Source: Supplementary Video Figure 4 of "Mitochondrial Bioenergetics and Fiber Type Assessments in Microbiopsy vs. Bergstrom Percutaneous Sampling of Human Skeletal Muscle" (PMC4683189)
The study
The authors take vastus lateralis muscle from healthy young adults with a thin microbiopsy needle or a wider Bergstrom needle, separate it into small fiber bundles, permeabilize these with saponin, and measure mitochondrial respiration and hydrogen peroxide emission, with or without blebbistatin (BLEB), a myosin II ATPase inhibitor.

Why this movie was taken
It is one of four recordings of bundle conformation following addition of 2 mM ADP (with 5 mM pyruvate and 2 mM malate) in MiR05 buffer at 33–37°C, covering both needle types with and without BLEB. From the file number and text order, this is probably a microbiopsy bundle with BLEB; the frames carry no label, so the condition is not certain. It was filmed with a smartphone camera in ordinary colour, with no fluorescent marker. One view, with black side borders. The paper says each video lasts 4 min; playback may be sped up. No scale bar or clock.

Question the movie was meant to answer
Does the shape or size of the bundle change over time after ADP is added, and if so, how?

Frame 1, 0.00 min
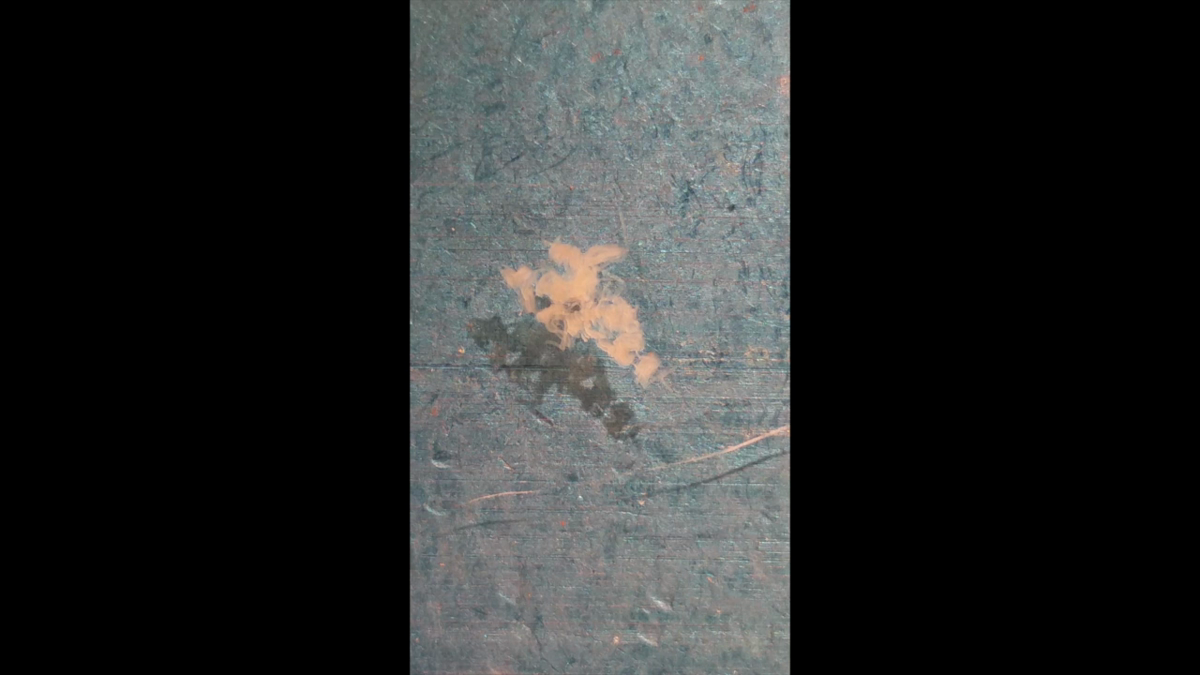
This is a small bundle of human vastus lateralis fibers, teased apart and treated with saponin, which strips cholesterol from the sarcolemma and makes it leaky while largely sparing the cholesterol-poor mitochondrial membranes and the myofilaments. The bath therefore controls the cell interior: pyruvate and malate can supply NADH to the respiratory chain, and the 2 mM ADP whose effect this recording follows lets ATP synthase run, so oxygen use rises. The myofibrils still work too. In permeabilized porcine heart strips, tension at low calcium rises with ADP over 0-5 mM (PMC9737397), and ATP made by the mitochondria can fuel cross-bridge cycling, so a bundle may shorten even with little calcium. Blebbistatin, probably present here, holds myosin in a weakly bound ADP-phosphate state and should oppose this. The movie asks whether the bundle keeps its shape, which matters because contraction can alter respiration and the diffusion of ADP and oxygen.

At the start the bundle is loosely spread rather than compacted: fibers bend into loops and frayed lobes with open gaps between them, and a tuft at one end is joined only narrowly. Two thin strands lie apart, only gently curved. The looping may come from cutting and teasing, or from shortening before filming; one frame cannot separate these, nor show respiration, cross-bridge state or whether ADP has already reached the fibers.

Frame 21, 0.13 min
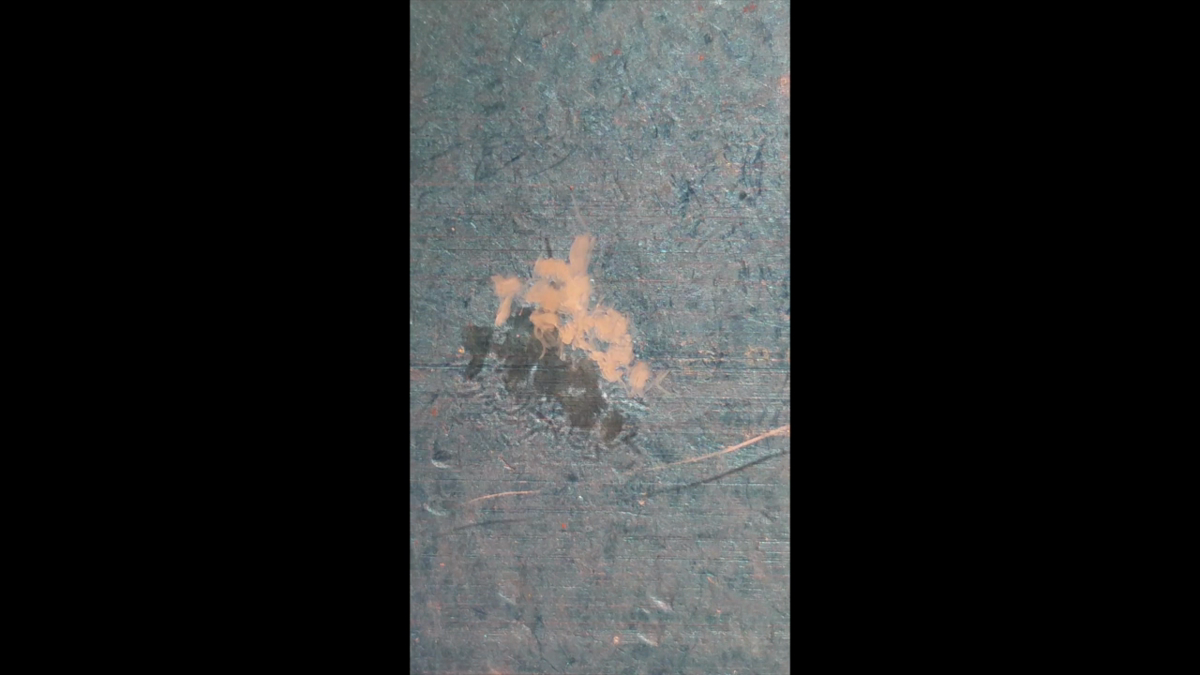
The bundle probably meets ADP only now: a hanging drop merges with the bath over the fibers at about 0.09 min, and liquid is still being delivered at about 0.11 min, so the starting view was most likely the state before addition. Swirling refractive streaks spread well beyond the bundle, showing solutions of different concentration mixing. Saponin-treated fibers have little membrane barrier, so ADP should start to enter from the exposed surfaces, reaching the cores of thick lobes later.

The bundle changes shape as the drop lands. One upper lobe is already swung upright in the first view after contact, the tuft at the opposite side folds downward, and the bundle shifts slightly, with fewer fine loops spread at its edges. Flow bending limp, narrowly joined lobes is the simplest explanation for so abrupt a change; rapid cross-bridge shortening could contribute but cannot be separated here. The two distant strands stay put. The bundle remains open and lobed, so this rearranged form is the better baseline for judging slow contraction.

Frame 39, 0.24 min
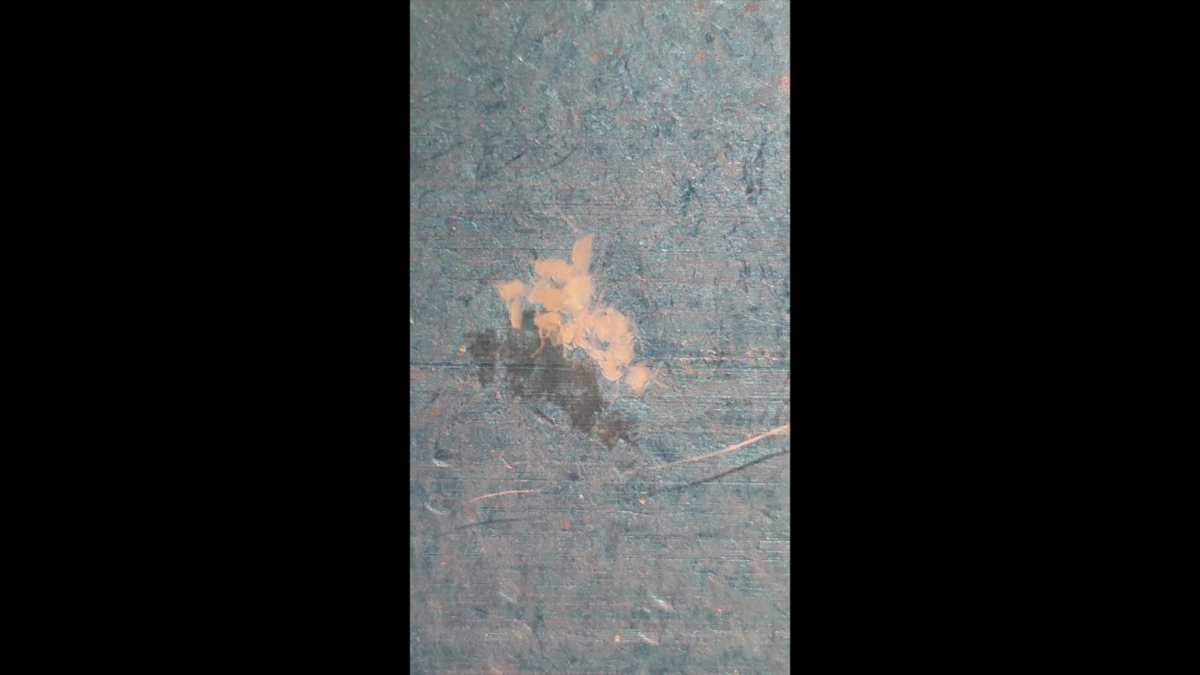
The bundle is still changing slowly after the visible mixing has ended, which makes flow alone a weaker explanation than it was for the abrupt rearrangement. The refractive streaks are nearly gone by about 0.14 min, so the steepest concentration differences have probably evened out around the fibers, though ADP may still be diffusing into the thicker lobes. Afterward, the side tuft keeps pivoting gradually: its hanging lobe turns from slanted to nearly vertical and moves slightly toward the main mass. A fine fiber at the top tilts away from the upright lobe, and small gaps among the upper lobes narrow.

The bundle's overall length barely changes, so this is local bending and slight tightening rather than clear whole-bundle contraction. Early cross-bridge shortening in some fibers could cause it, and would mean incomplete myosin inhibition if blebbistatin is present. Weak residual currents, settling or elastic recoil of loosely attached lobes remain possible. The distant strands stay still.

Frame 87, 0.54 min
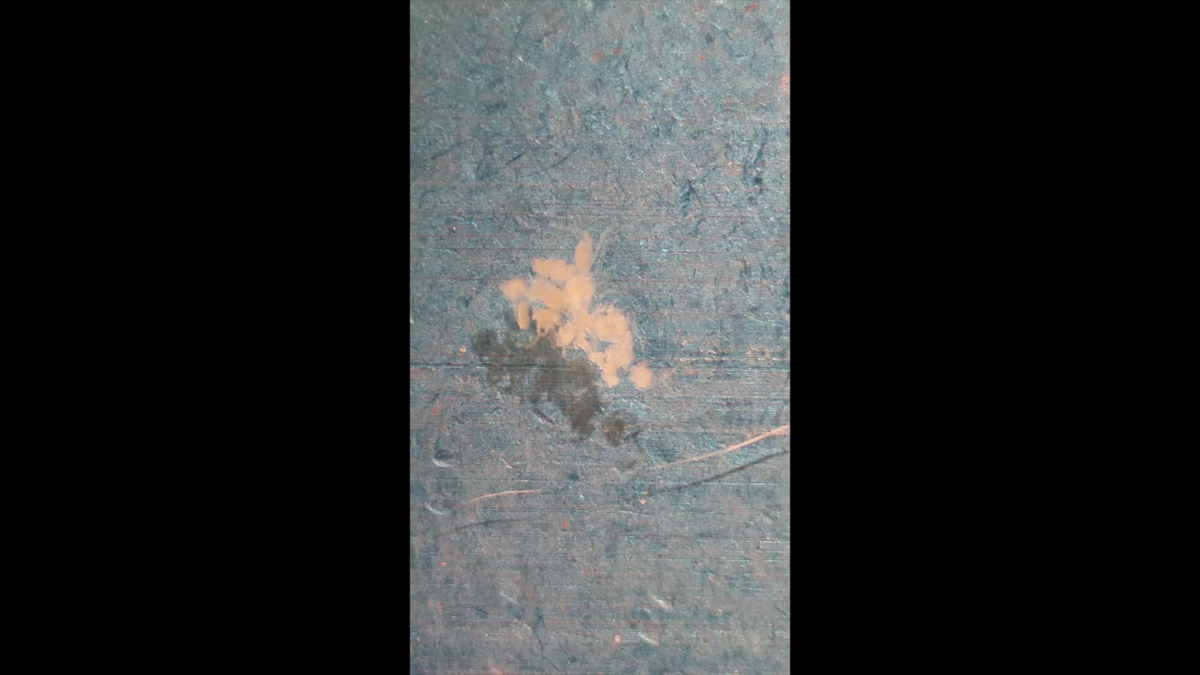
The bundle keeps remodelling slowly, and its lobes now change form as well as position. The side tuft's hanging lobe swings fully upright and moves closer to the main mass without clearly shortening, the upright lobe narrows and its tip draws in slightly, and the frayed lobe at the opposite end rounds into a compact knob, widening the gap beside it. A loose fiber below the bundle bends from drooping to nearly sideways, and the fine fiber at the upright lobe's tip bends outward while another splays off the opposite side.

These changes build gradually with no visible mixing, so slow cross-bridge cycling, fuelled by ATP that mitochondria make from the added ADP, is a plausible cause of the rounding. If blebbistatin is present, inhibition would be incomplete. Lobes rotating toward the viewer, settling or elastic recoil could still mimic it. The bundle's projected area does not fall but rises by about 3%, and end-to-end length is unchanged, so whatever contraction there is remains local and does not yet make the bundle smaller. The distant strands stay still, but may not be muscle, so they are a poor control.

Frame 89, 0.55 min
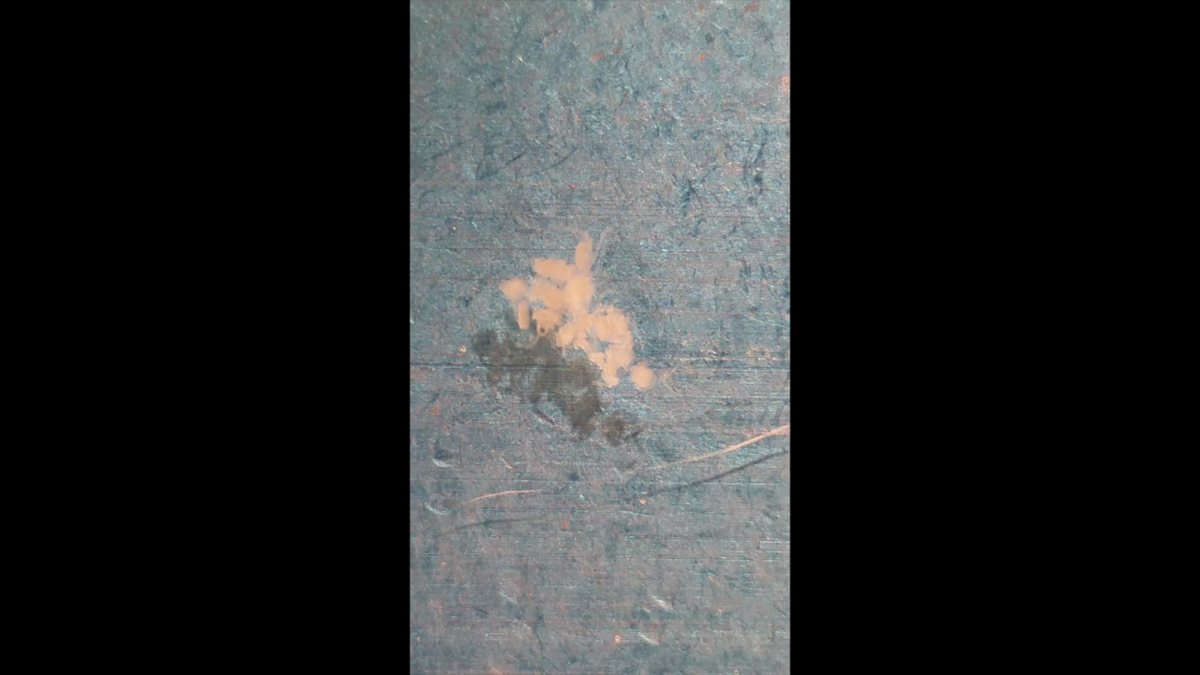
The bundle holds its shape over this interval of less than a second: the upright lobe, the side tuft, the rounded end knob and the gap beside it all keep their form and position, and the loose fibers do not measurably bend. No fiber twitches or recoils suddenly, so whatever drives the remodelling is slow. That fits weak cross-bridge cycling, limited by how fast ADP diffuses in and mitochondria turn it into ATP, but passive settling of loose lobes would look just as still over so short a time.

This pause therefore does not show that shortening has stopped or that myosin is fully inhibited. Mitochondria may be respiring steadily throughout, since oxygen use leaves no visible sign in an unlabelled bundle.

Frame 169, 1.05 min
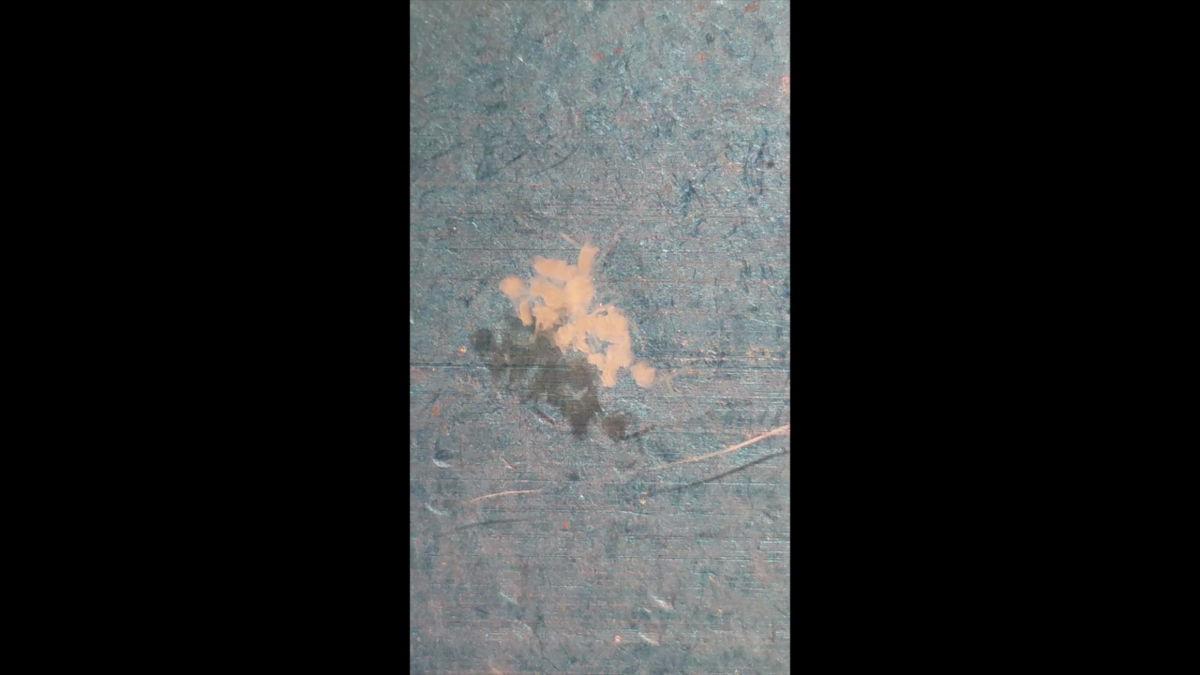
The fibers keep tightening locally, and for the first time the bundle becomes smaller, losing about 3% of its projected area in half a minute. The upright lobe gets shorter and leans over, the side tuft's hanging lobe draws up slightly as the tuft rounds, and the end knob shrinks by about 15%. The fine fiber at the upright lobe's tip swings outward and straightens. The central gap widens somewhat rather than closing, as the lobes around it compact. End-to-end length hardly changes, so this is not whole-bundle contraction.

The shadow gives a second view: the tuft's shadow also becomes rounder, favouring real compaction over rotation alone. The shadows stay well separated from the fibers by a similar distance, so the bundle appears suspended above the floor and sinking is a weaker explanation.

Slow cross-bridge shortening, supported by mitochondrial ATP, remains plausible, while elastic recoil or slight drift of the suspended lobes could contribute. If blebbistatin is present, so small a response fits strong but incomplete myosin inhibition; without a control, it cannot identify the treatment.

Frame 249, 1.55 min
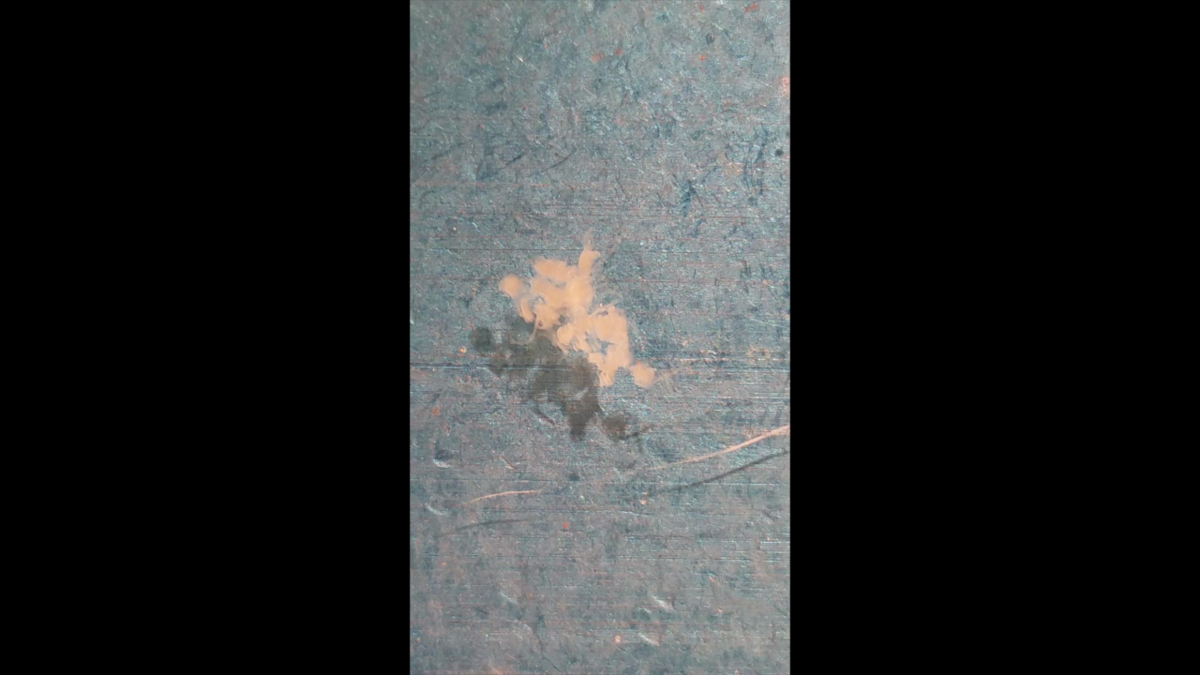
The main fiber mass goes on compacting, but gently: its projected area falls by about another 2%. The side tuft's hanging lobe draws up about as far as it did in the previous half minute, the upright lobe's tip draws in a little more, and the central gap begins to narrow. The end knob and end-to-end length stay almost the same. The largest movement is at the edge, where the fine fiber at the upright lobe's tip swings back through roughly 60 degrees, from strongly outward-leaning to nearly vertical, steadily across the whole interval. The base of the loose fiber below the bundle also hangs more steeply again.

Both fibers partly reverse their earlier direction, which steady shortening alone would not predict. Small twists of their attachment points, elastic recoil or faint currents fit better, so these free ends are poor evidence for cross-bridge shortening. Within the lobes, weak contraction remains possible because the compaction still accumulates slowly. Such a small response would suit mostly blebbistatin-inhibited myosin, although passive tightening of folded lobes could look the same. Respiration may continue unseen.

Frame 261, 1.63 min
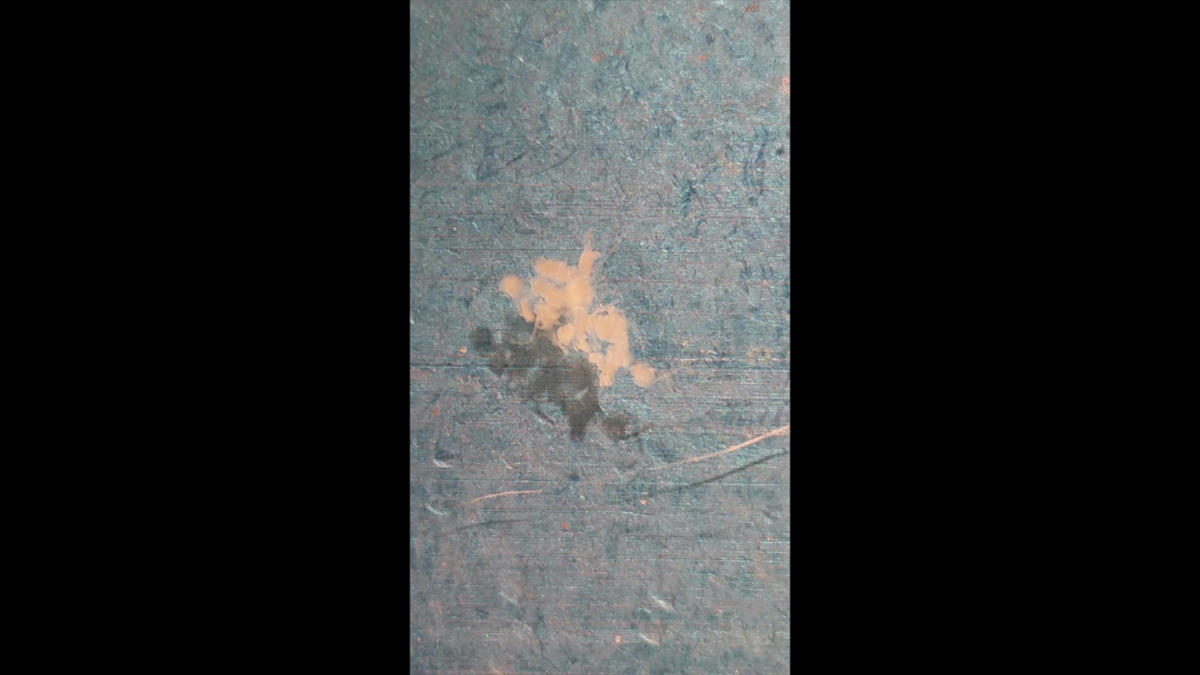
The bundle holds its shape over these five seconds. The upright lobe, end knob, side tuft and central gap keep their outlines, the bundle's shadow matches, and end-to-end length does not measurably change. Even the fine fiber at the upright lobe's tip and the loose fiber below the bundle, parts that moved in the previous half minute, now stay put. Because such thin, free ends bend easily, their stillness suggests that currents around the bundle are weak at this moment.

This says little about myosin: compaction at the slow rate seen over the previous half minute would be too small to detect in so short a time. Weakly cycling cross-bridges, blebbistatin-inhibited cross-bridges, or myofibrils that have shortened and now hold a steady length would all look like this. Mitochondria could still be phosphorylating ADP, since that needs no change in fiber shape.

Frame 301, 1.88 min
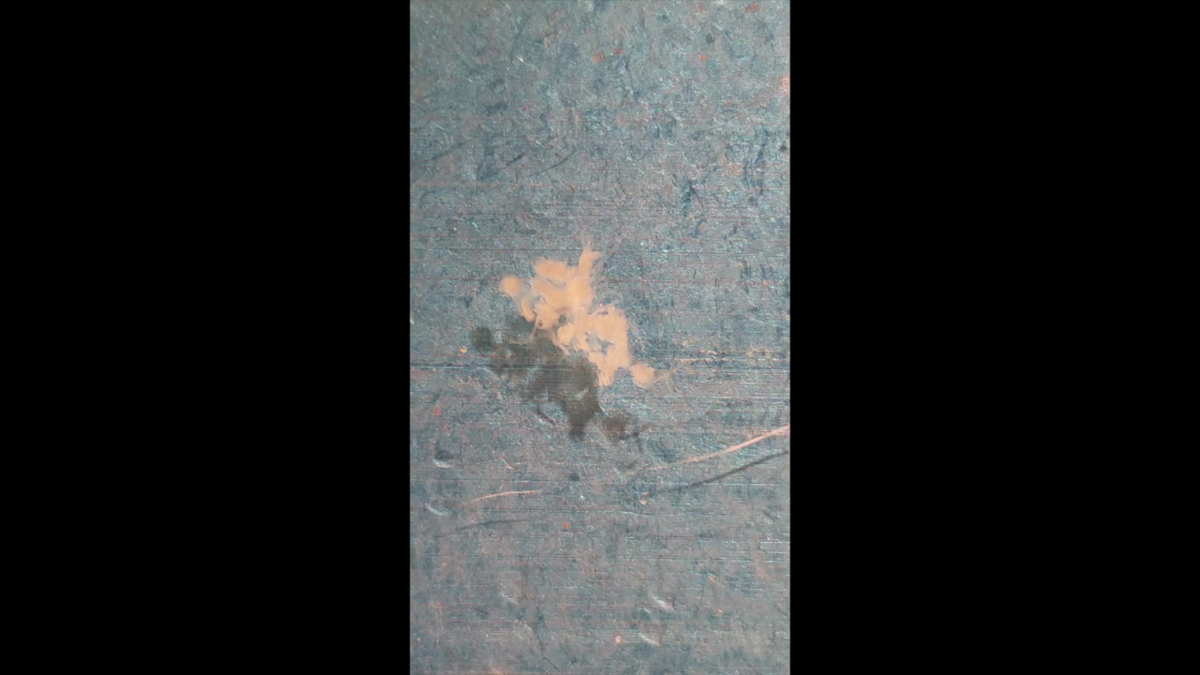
The bundle changes little over these 15 seconds, but it is not completely still. Its projected area slips by about another 1%, the upright lobe's tip draws in very slightly and the central gap narrows a little, while the side tuft, end knob and end-to-end length stay the same. The clear movement is at the edge: the fine fiber at the upright lobe's tip leaves its vertical position and leans toward the side tuft by roughly 20 degrees. So thin a free end could be turned by a faint current, recoil or a slight twist of the lobe it grows from, so the swing is weak evidence for contraction.

Net compaction has therefore slowed without clearly stopping. ADP has probably had time by now to diffuse into all but the thickest lobes, so delayed entry is a weaker explanation for the slowness. Mostly blebbistatin-inhibited myosin would account for it, but so would cross-bridges working against elastic resistance, or passive settling of folded lobes. The nearly stable shape does not show whether mitochondria are still phosphorylating ADP.

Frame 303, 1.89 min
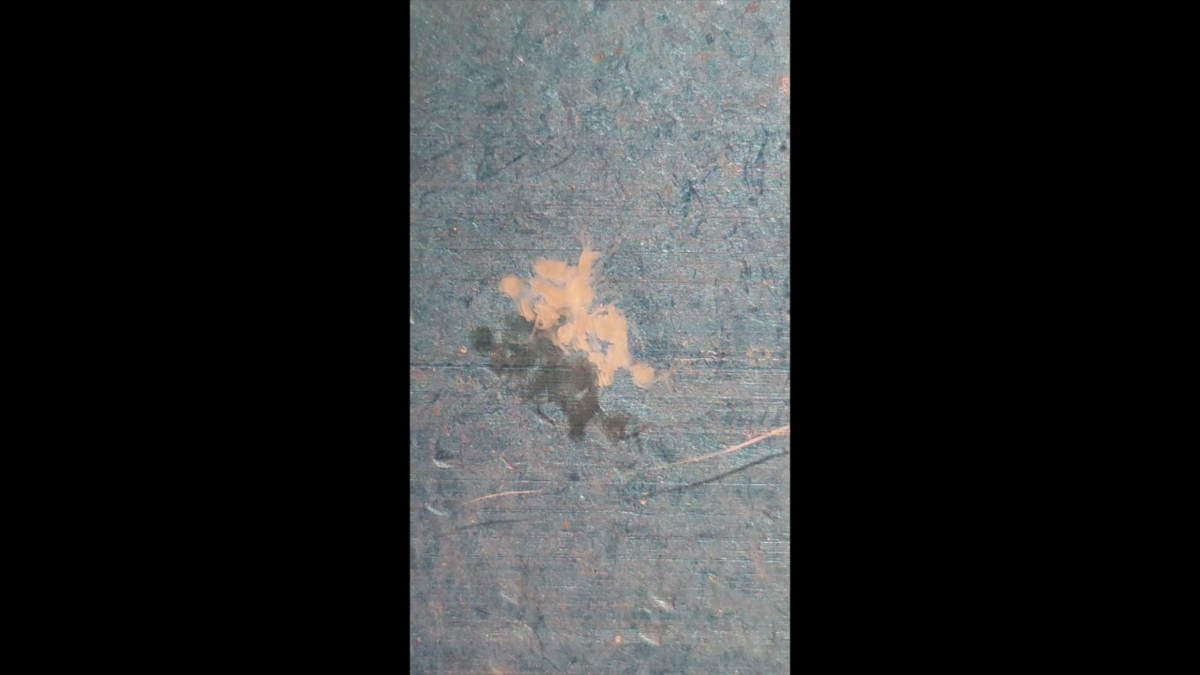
The bundle does not visibly change over this interval of less than a second. The upright lobe, side tuft, end knob and central gap keep their shape and place, the fine free fibers do not bend, and the bundle's shadow matches. The distant strands also stay where they were.

So short a step only rules out a sudden twitch, recoil or gust of flow. It says nothing about slow compaction, because shortening at even the early rate would hardly show in this time. The myofibrils could be relaxed with blebbistatin-inhibited myosin, or holding a nearly steady length with some cross-bridges attached. Mitochondria may still be turning ADP into ATP in either case, which this unlabelled view cannot reveal.

